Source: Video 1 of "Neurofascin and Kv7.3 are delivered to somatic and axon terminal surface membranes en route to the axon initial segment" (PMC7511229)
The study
The authors use live imaging, photobleaching and photoconversion in cultured cortical neurons to ask how membrane proteins of the axon initial segment, mainly Neurofascin186 (Nfasc186), reach that domain.

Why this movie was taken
It looks at the cell surface of cultured rat cortical neurons, transfected at 3 days in vitro and imaged 16-18 h later, before the initial segment forms. They express Nfasc186 carrying super-ecliptic pHluorin (SEP) on its extracellular part. SEP is a pH-sensitive GFP: it fluoresces at neutral pH, as at the cell surface, and is quenched inside acidic vesicles. KHC560-halo was co-expressed to identify axon terminals. TIRF illuminates only about 110 nm next to the coverslip. Top panel: a soma; lower panel: an axon terminal; magenta dashed lines outline each. The display appears inverted, so darker means more SEP signal. Cyan arrowheads were added by the authors to point out some individual events. Frames are 50 ms apart; the clock runs from 0 to 15 s. Scale bars 5 µm.

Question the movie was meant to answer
How does surface SEP-Nfasc186 signal behave over time at the soma and at the axon terminal, and are there events consistent with vesicles fusing with the membrane?

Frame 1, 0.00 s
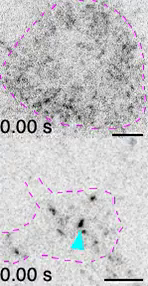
These young cortical neurons have not yet built an axon initial segment, but they already express Nfasc186, an adhesion protein that spans the membrane and that ankyrin-G later anchors in that domain. New Nfasc186 is made and processed in the soma, packed into carriers, and inserted where those carriers fuse with the plasma membrane. The SEP tag sits inside the acidic carrier lumen, where it is quenched, and lights up when a fusion pore exposes it to neutral medium. Kinesin-1 motors can haul cargo to the axon tip, and the KHC560 motor fragment marks that terminal here. The movie can therefore ask whether insertion occurs at the soma, the terminal or both.

At the start, the soma already carries Nfasc186 over its basal membrane, in a fine, patchy distribution that is weaker centrally; uneven adhesion to the coverslip within the shallow TIRF field could add to that pattern. The terminal has little diffuse signal but several compact spots, the strongest being the one the authors mark. That spot may be a carrier that has just fused, its Nfasc186 not yet dispersed, but a stable surface cluster or a neutral-pH vesicle near the membrane would look the same. Only its behaviour over the next frames can separate these.

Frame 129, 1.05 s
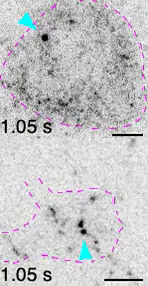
Carriers now appear to be delivering Nfasc186 at both the soma and the axon terminal. Near the soma's edge, a compact SEP spot that was absent at 0.90 s is intense by 1.05 s. Over the same step, a second spot becomes strong in the terminal beside the one marked earlier, where only a faint speck had been visible at the start. Such sudden brightening in place fits a fusion pore opening: protons escape, the lumen becomes neutral, and many SEP tags packed in one carrier light up together. A neutral carrier moving into the TIRF field could also brighten, though neither spot shows a visible approach; outward spread of the signal would favour fusion.

The older terminal spot stays compact for the whole second, so its Nfasc186 is not dispersing quickly. That makes a stable cluster or a retained carrier more plausible, without excluding an earlier fusion. Elsewhere, the soma's patchy surface signal only flickers, with no clear net gain.

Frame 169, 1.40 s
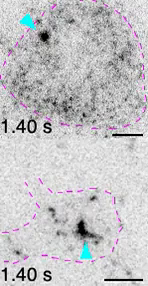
Nfasc186 is now spreading from both marked sites, which strengthens the case for carrier fusion. In the soma, the spot stays in place but widens and by 1.40 s has a fuzzy fringe, as expected if Nfasc186 passes through an open pore and diffuses into the surrounding membrane. Continued brightening of a saturated spot could explain some of the early widening.

In the terminal, the two neighbouring spots enlarge and merge by about 1.20 s. Signal then extends to one side, faintly at 1.30 s and as a clear tail at 1.40 s, along a path where weak specks already lay. The tail reaches roughly 2 µm, probably too far in this time for free diffusion of a membrane protein or for motor transport. A tubular carrier neutralising along its length, or a second carrier fusing nearby, may contribute; a narrow strip of membrane could also channel the spread. Elsewhere, the soma's surface Nfasc186 only flickers.

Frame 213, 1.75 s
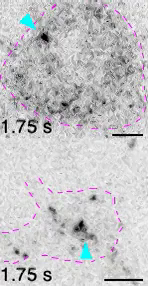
Nfasc186 keeps spreading from both delivery sites. In the terminal, the tail breaks into weak specks by about 1.50-1.60 s and the newly brightened spot loses much of its signal by 1.70 s, while the membrane within 1-1.5 µm of it stays well above its starting level. The terminal's overall signal does not fall, so released Nfasc186 is being redistributed within the terminal rather than bleached, re-acidified or carried off. The older spot just above it remains compact, so it is better read as a separate store that was there before the delivery.

At the soma site the dense core shrinks modestly, yet the faint surround reaching about 1.3 µm from the centre persists. Nfasc186 is therefore still feeding into the neighbouring membrane, with the rest perhaps held back by a narrow pore or a slowly flattening carrier. The core saturates the display, so its loss could be larger than it looks.

In a process joining the terminal, two compact spots are strong by 1.70 s where one weaker spot lay, possibly new insertion or carriers nearing the membrane. Elsewhere, the soma's surface Nfasc186 only flickers.

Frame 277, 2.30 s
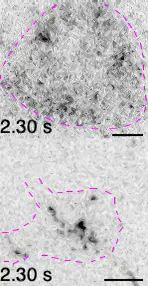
Nfasc186 is dispersing from both delivery sites, which makes carrier fusion the best explanation for each. At the soma site the dense core loosens from about 1.85 s, breaks into a speckled patch by 2.00 s, and by 2.20-2.30 s is a weaker core inside a blurred area about 2 µm wide. Fading with broadening fits lateral diffusion after fusion better than a carrier leaving or re-acidifying, which should dim without spreading. The pace suits a membrane protein not yet tethered by ankyrin-G, although carrier flattening may set the early delay.

In the terminal, the spot that lit up at 1.05 s fades back toward its starting level, with brief rebounds, and leaves a diffuse surround and weak specks within about 1.5 µm. The compact core that remains is the older spot, in the same place since the movie began. It is therefore not the newly delivered load, and its persistence says nothing against that delivery. It is probably a surface cluster or a neutral carrier near the membrane.

The two spots in the adjoining process fluctuate, then weaken by 2.30 s, so lasting insertion there is unproven.

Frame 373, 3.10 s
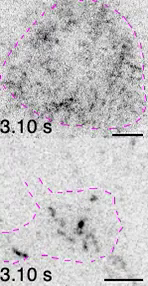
Nfasc186 released at the soma site continues to disperse into the surrounding membrane. The remaining core breaks up by about 2.70 s, and a weak, diffuse patch about 2 µm wide is left at 3.10 s. The fast loss is over, and dilution into existing surface Nfasc186 probably hides any further spread. A small spot near the soma's upper edge stands out from about 2.55 to 2.80 s, then fades; it was already about as strong in the first second and weakened before this, so it is more likely a recurring cluster than a new fusion. The patch along the lower edge only fluctuates.

In the terminal, the second delivery site is back near its starting level by about 3 s, but the terminal as a whole still carries more SEP-Nfasc186 than before that delivery, mostly as diffuse signal and shifting specks. The protein has therefore spread within the terminal rather than vanished. The older core stays compact.

In the adjoining process, the paired spots nearly vanish at 2.70 s, return by 2.80 s and form a strong short streak by 3.10 s. Repeated dimming and recovery in one place suggests membrane or carriers moving within the TIRF field, though the final rise could include new fusion.

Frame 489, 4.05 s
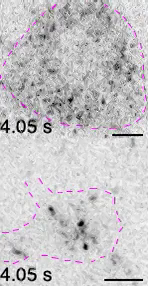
The soma has not fully absorbed the delivered Nfasc186: by about 3.60 s the patch has lost its outline, yet the membrane around the release site still holds a faint, broad surplus at 4.05 s. A flattened, centre-less surplus is the expected late stage of dispersal by diffusion. A compact spot at the soma's lower edge at 3.60 s is gone by 3.70 s with no resolved halo, so it does not count as a delivery.

The terminal also keeps a surface surplus from its own delivery at 1.05 s, now shared between diffuse signal and specks around the older core. The core looks double or elongated at 3.70-3.90 s, with weak branching signal around it, then is compact again at 4.05 s; jostling clusters or carriers, or tubular membrane entering the TIRF field, probably overlie the slower spread. A speck about 2 µm beyond the delivery site has been stronger since about 3 s and stands out at 4.05 s. It could be released Nfasc186 collecting in a cluster, a carrier, or a further fusion; the gradual rise argues against a single abrupt one.

The adjoining process's spots rise and fall again, ending weaker and blurred, which again argues against lasting insertion.

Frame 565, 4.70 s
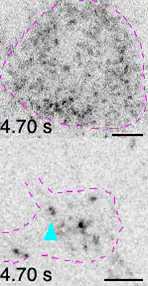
Neither the soma nor the terminal shows a clear new delivery of Nfasc186 over this interval. In the soma, surface Nfasc186 stays concentrated along the lower edge, where small spots regroup from moment to moment without one brightening and spreading. The membrane there may simply lie closer to the coverslip or hold loose clusters.

In the terminal, the older core has persisted for several seconds, which further favours a confined cluster or retained neutral carrier. Branched signal links it to neighbouring specks at 4.60 s and has mostly gone by 4.70 s, too brief for steady diffusion; tubular membrane moving through the TIRF field is more likely. The speck that stood out at 4.05 s weakens at 4.15 s but is strong again at 4.60 s in the same place. Nfasc186 there is thus held at a recurring site whose signal flickers, and a single dip is not evidence that it has left.

The authors now mark a spot near the terminal's neck. It has been visible since the start at a roughly steady level, so its Nfasc186 is not newly exposed here, and any fusion must show itself later.

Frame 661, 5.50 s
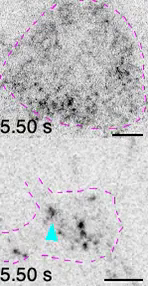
The terminal now gives its clearest sign of Nfasc186 delivery since the first second. The marked spot near its neck brightens sharply in place between 4.70 and 4.80 s, as expected if a fusion pore opens and neutralises a packed carrier. Its core then shrinks by 4.95 s, acquires a ragged fringe at 5.10 s, and is a weak, blurred patch by 5.50 s. Dimming with modest broadening, while the central core persists, suggests Nfasc186 is escaping into nearby membrane rather than bleaching. The loss is uneven, with a compact core again at 5.20 s, so a pore that restricts release or carrier movement in the TIRF field may contribute. The weak spot already there may have been a surface cluster or a partly neutral carrier.

Beside the central core, existing specks regroup into a short chain by 5.50 s, more like moving tubules or clusters than new insertion. In the soma, surface Nfasc186 only flickers, with no spot brightening and spreading.

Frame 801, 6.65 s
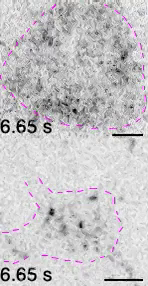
The neck site is releasing its Nfasc186 slowly, over seconds rather than in one quick collapse. Its spot is strong with a ragged fringe at 5.90 s, broadens to one side at 6.05 s, weakens by 6.45 s and is compact again at 6.65 s. Averaged over these swings it is still well above its level before the 4.80 s brightening but lower than at its peak, and weak extra signal reaches about 1 µm around it. The swings are only slightly larger than the flicker this spot showed before it brightened, so a second fusion is not needed to explain them. A fusion pore that stays narrow, a carrier that flattens slowly, or Nfasc186 partly held in a cluster would all give gradual escape. In other neuronal cultures some SEP-tagged receptors also stay clustered at the insertion site for more than 4 s (PMC4217495), though there only in older cultures.

Elsewhere in the terminal, the central core persists, though smaller by 6.65 s, while the chain beside it stretches, branches and separates into weak specks, probably mobile tubules or clusters.

In the soma, surface Nfasc186 remains richest along the lower edge, but its spots only regroup or flicker. None gives a resolved brightening followed by spread.

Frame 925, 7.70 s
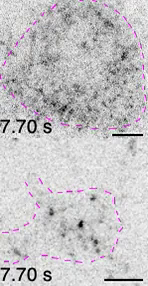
Neither the soma nor the terminal shows a convincing new delivery of Nfasc186 over this second. In the terminal, Nfasc186 stays confined to a few places. The central core, which had looked smaller at 6.65 s, is strong and slightly larger again by 7.35-7.70 s, so that shrinkage was not lasting loss. The neck spot is still present about 3 s after it brightened, though it fluctuates and ends weaker, with no resolved halo. That fits slow or intermittent escape from a cluster or retained carrier better than a single full collapse into the membrane.

Toward the terminal's far lower side, existing weak specks regroup into two compact spots by 7.50-7.70 s. They build from visible signal rather than appearing abruptly, so moving carriers or clusters are likelier than fusion. In the adjoining process, signal alternates between a streak and separate spots, again suggesting mobile tubules or membrane.

In the soma, a compact spot at the lower edge fades by 7.00 s without spreading, while the richer surface patch there persists and only flickers.

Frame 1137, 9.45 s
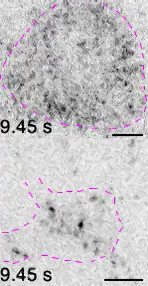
A carrier holding visible Nfasc186 is now travelling toward the terminal. From about 7.90 s a compact spot appears roughly 5 µm outside the terminal's neck and in line with it, and by 9.45 s it has come more than 1 µm closer, at about 1.4 µm/s. The axon shaft leading to the terminal probably runs there. Steady motion in one direction fits anterograde transport on microtubules, and the visible SEP means the lumen is at least partly neutral.

Within the terminal no clear new delivery appears. The neck spot broadens at 8.00 s, becomes ragged at 8.85 s and looks compact at 9.15 s, but on average it keeps declining toward its level before the 4.80 s brightening, as expected for slow release. The central core changes much less, which argues against bleaching as the cause. Weak branching signal fills part of the gap between the two sites by 9.15-9.45 s, either mobile tubules or Nfasc186 spreading from them.

In the adjoining process, a spot strong at 8.00-8.30 s is faint by 8.60 s without a resolved halo, again suggesting moving carriers or membrane. In the soma, the lower-edge patch strengthens at 8.60 s, softens by 8.85 s and regains spots by 9.15 s, like its earlier flicker.

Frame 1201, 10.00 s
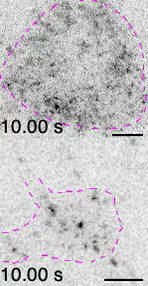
No new delivery of Nfasc186 stands out in either compartment over this half second. The partly neutral carrier outside the terminal keeps advancing toward the neck, faint but without reversing, which supports motor-driven anterograde transport over drifting surface protein.

In the terminal, the neck site loosens into a weaker, ragged or double spot. It is weakest near 9.60 s, partly recovers by 9.70-9.80 s and is weak at 10.00 s, by now close to its level before the 4.80 s brightening. About 5 s after that event most of the added Nfasc186 has left the site, probably by slow spread into the neighbouring membrane, while the spot that preceded it remains and flickers. The central core persists nearby, and the branching signal between the two sites thins into separate specks.

In the adjoining process, the paired spots nearly vanish at 9.70 s, return at 9.80 s and leave one weak spot, again suggesting moving membrane or carriers. In the soma, Nfasc186 gathers loosely near the left edge at 9.80-9.90 s and is weaker by 10.00 s, while the lower-edge patch only regroups. Neither shows a compact flash followed by spread, so both fit flicker of the surface pool.

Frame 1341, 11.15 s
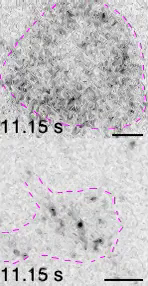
The partly neutral carrier continues along its path toward the terminal, moving another 1.5 µm or so between 10.00 and 11.15 s without reversing, as a motor-driven carrier would. Neither compartment shows a clear new delivery.

Toward the terminal's far lower side, one spot becomes compact and strong at 10.40 s, weakens into specks by 10.60 s, and a branched cluster re-forms at nearly the same place by 11.15 s. A brief fusion could produce the first peak, but Nfasc186 was already visible there, no halo widens, and its return fits tubules or carriers moving within the TIRF field better. A spot near the upper edge also strengthens at 10.60-10.75 s, then weakens without resolved spread. The neck site dims at 10.75 s and recovers around its original level, so it is back to ordinary flicker, and the central core persists.

In the soma, spots near the right edge come and go, and the lower-edge patch only regroups; its softer texture at 10.75 and 11.15 s is probably compression. A compact spot near the upper right edge stands out at 11.15 s, too late to judge whether it is a fusion.

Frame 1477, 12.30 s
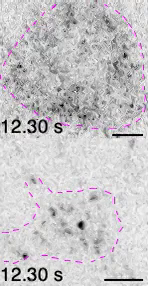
The Nfasc186 carrier that has been approaching reaches the mouth of the terminal's neck by about 12.00-12.30 s. It slows a little, to roughly 1 µm/s, and becomes easier to see, perhaps because it comes closer to the coverslip. Its path into the neck supports the view that it is being carried down the axon to the terminal.

Neither compartment shows a clear new delivery. The terminal's central core stays strong and looks slightly larger by 12.10-12.30 s; because it neither flashes nor spreads, a confined cluster or retained neutral carrier still fits best. Chains of weak signal run from it toward the neck and the far lower side at 11.35 s, have largely broken up by 11.50 s, and partly re-form at 11.70 s, probably as mobile tubules or small clusters. In the adjoining process, a spot almost absent at 12.10 s is strong at 12.30 s, but signal recurred there at 11.35 and 11.70 s, so a returning carrier is as plausible as fusion.

In the soma, the upper-right spot is gone by 11.35 s without a resolved halo, so it does not count as a delivery. Surface Nfasc186 along the lower and right edges only regroups.

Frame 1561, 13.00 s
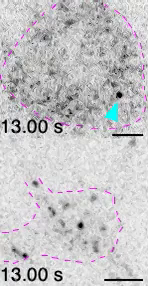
The soma now appears to receive a second clear delivery of Nfasc186, its first since the one at about 1 s. In the basal membrane toward the soma's lower right, a compact SEP spot is absent at 12.75 s, intense by 12.85 s and slightly larger but still sharp-edged at 13.00 s. No approaching spot precedes it, so a packed carrier opening a fusion pore and neutralising within about 100 ms is the best reading. A neutral carrier dropping into the TIRF field remains possible, because Nfasc186 has not yet visibly spread. The earlier soma site also stayed compact before dispersing, so the next second is the real test. The rest of the soma's surface Nfasc186 only regroups.

In the terminal, the central core persists, and a chain of weak signal toward the neck forms and breaks up again by 13.00 s. In the adjoining process, signal alternates between one spot, a pair and a streak, so the spot that was strong at 12.30 s was more likely a moving carrier or tubule than fusion.

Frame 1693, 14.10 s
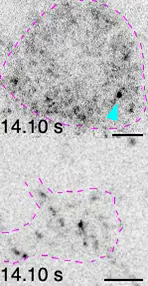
Nfasc186 is beginning to spread from the newer soma site, slowly. Its spot stays compact and in place, but the membrane 0.7-1.5 µm around it brightens gradually from 13.00 to 14.10 s, well beyond the flicker seen elsewhere in the soma. A docked neutral carrier should not feed its surroundings in this way, so fusion through a narrow pore, or with a carrier that flattens slowly, becomes more likely. Because the centre saturates the display, its steady appearance cannot show how much Nfasc186 remains. The first soma site gained its surround within about 0.3 s and was loosening by 0.8 s, so release here is several times slower.

In the terminal's narrow neck, the carrier that came down the path toward it advances another 1.6 µm between 13.00 and 14.10 s, about 1.5 µm/s. Since 8.50 s it has covered some 7 µm, averaging 1.3 µm/s without reversal, which fits anterograde motor transport, possibly on kinesin-1. For its SEP to be visible the lumen must be at least partly neutral, so not every bright spot here is fused cargo. The central core persists and by 14.10 s gains a tail toward specks that were already visible, probably a tubule or moving clusters.

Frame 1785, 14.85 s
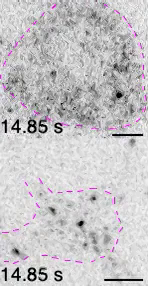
Nfasc186 continues to seep from the newer soma site. About 2 s after it appeared the spot is still dense and in place, but the surrounding membrane out to about 1.5 µm has roughly doubled its SEP signal, on all sides. That gain has no match elsewhere in the soma, so fusion is now well supported, with much of the cargo apparently still held at the site. A long-lived narrow pore or a confined cluster could set this pace. Near the soma's left edge a compact spot is visible at 14.10 s, weakens, recurs at about 14.40-14.60 s and blurs by 14.85 s, which fits a flickering cluster. Surface Nfasc186 near the right edge regroups into a stronger patch.

In the terminal, the carrier that advanced through the neck fades from about 14.25 s and makes little further visible progress; leaving the TIRF field or re-acidification could explain this, and no halo marks a fusion. Near the upper edge a weak spot strengthens by 14.35 s, dips at 14.45 s and recovers without spreading, so fusion there is possible but unproven. The central core loses its tail yet persists. In the adjoining process, signal nearly vanishes at 14.60 s and returns by 14.70 s, again favouring moving carriers or membrane.

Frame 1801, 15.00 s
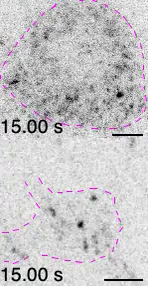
The movie ends with two supported deliveries of Nfasc186 in each compartment: the soma events near 1.00 and 12.80 s and the terminal events near 1.05 and 4.80 s. Each began as an abrupt brightening in place and was followed by signal spreading into nearby membrane. The newer soma spot is still dense about 2.2 s after it appeared, with a faint surround, so its release is incomplete. Near the soma's left edge Nfasc186 condenses into a short, intense streak at 15.00 s; a compact spot came and went at nearly the same place over the last second, so regrouping of the surface pool is likelier than a new fusion.

In the terminal, the central core persists, in the same place as at the start, and the neck site loosens from a compact spot at 14.90 s into a weaker, elongated one, within the flicker it showed before its delivery. The adjoining process's spot breaks into weak specks, again probably moving carriers or membrane. The terminal's long-lived spots therefore coexist with real delivery events and do not argue against them. Four events in one soma and one terminal cannot show which compartment receives more.

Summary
Young neurons make Nfasc186 in the soma, pack it into carriers and insert it by fusion with the plasma membrane. SEP, quenched in an acidic lumen, brightens when a fusion pore neutralises it. From 0.00 s the soma holds a patchy basal surface pool, whereas the terminal shows discrete spots over little diffuse signal. Near 1.00-1.05 s Nfasc186 brightens abruptly at one site in each compartment. The soma site spreads within 0.3 s, loosens from about 1.85 s, is a diffuse patch about 2 µm wide by 3.10 s, and leaves a faint local surplus for several seconds more. The terminal site sends out a tail by 1.40 s and is back near its starting level by about 3 s, while the terminal as a whole keeps roughly a quarter more signal until about 5 s. A spot near the terminal's neck brightens at 4.80 s, gains a surround, and declines over about 5 s. From 7.90 s a carrier moves toward the terminal, through its neck by 14 s. A second soma spot appears at 12.80 s; it stays dense to 15.00 s while its surround slowly fills. A compact terminal core, present from the first frame, lasts throughout.

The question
The movie answers it for these two regions. At the soma, surface Nfasc186 is broad and flickering, with no clear net change; at the terminal it is concentrated at recurring or persistent sites, and the overall signal steps up with each delivery and drifts back toward its starting level by about 9 s. Events consistent with fusion, meaning sudden brightening in place followed by spread, occur in both: soma at 1.00 and 12.80 s, terminal at 1.05 and 4.80 s. The first soma and first terminal events are the clearest. The neck event starts from a spot already there, and the second soma event has only begun to release. The fate of the terminal's surplus is not shown; spread into the axon or endocytosis could remove it. A separate photobleaching movie from this study shows surface Nfasc186 exchanging between terminal and axon over minutes, and the steadier core here argues against bleaching alone. Without a pH test, neutral carriers are not fully excluded, and one region of each kind cannot give relative rates. For a different cargo, VAMP2-pHluorin, about 8-10 times more events per cell were reported in the soma than in a growth cone at early stages (PMC7427632).

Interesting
First, release speed differs between sites. The first soma spot fades with a time constant near 1 s and the neck spot near 4 s, while the second soma spot is still dense after 2.2 s with a growing surround. Pore size, carrier flattening or clustering of Nfasc186 may control this. SEP-tagged receptors in other neuronal cultures show a similar persistent mode, lasting over 4 s with pores that close and reopen, but only after 10 days in vitro (PMC4217495). Confidence is low with four events and a saturated display; many unsaturated events with acid and ammonium pulses would test it.

Second, a carrier with visible SEP travels about 7 µm toward and into the terminal (8.50-14.00 s) at an average of 1.3 µm/s without reversing. Anterograde motor transport of a partly neutral carrier is likely. It is slower than the 2.3 µm/s mean the authors report for Nfasc186-mCh carriers, and it is one track. Dual imaging with a pH-insensitive tag, acid quenching and kinesin-1 inhibition would show its nature and motor.

Third, the terminal's core keeps its place for 15 s while two deliveries spread beside it. It could be an adhesion-linked cluster, an endocytic site or a retained neutral carrier. A brief acidic wash would quench only surface SEP; photobleaching would test exchange.

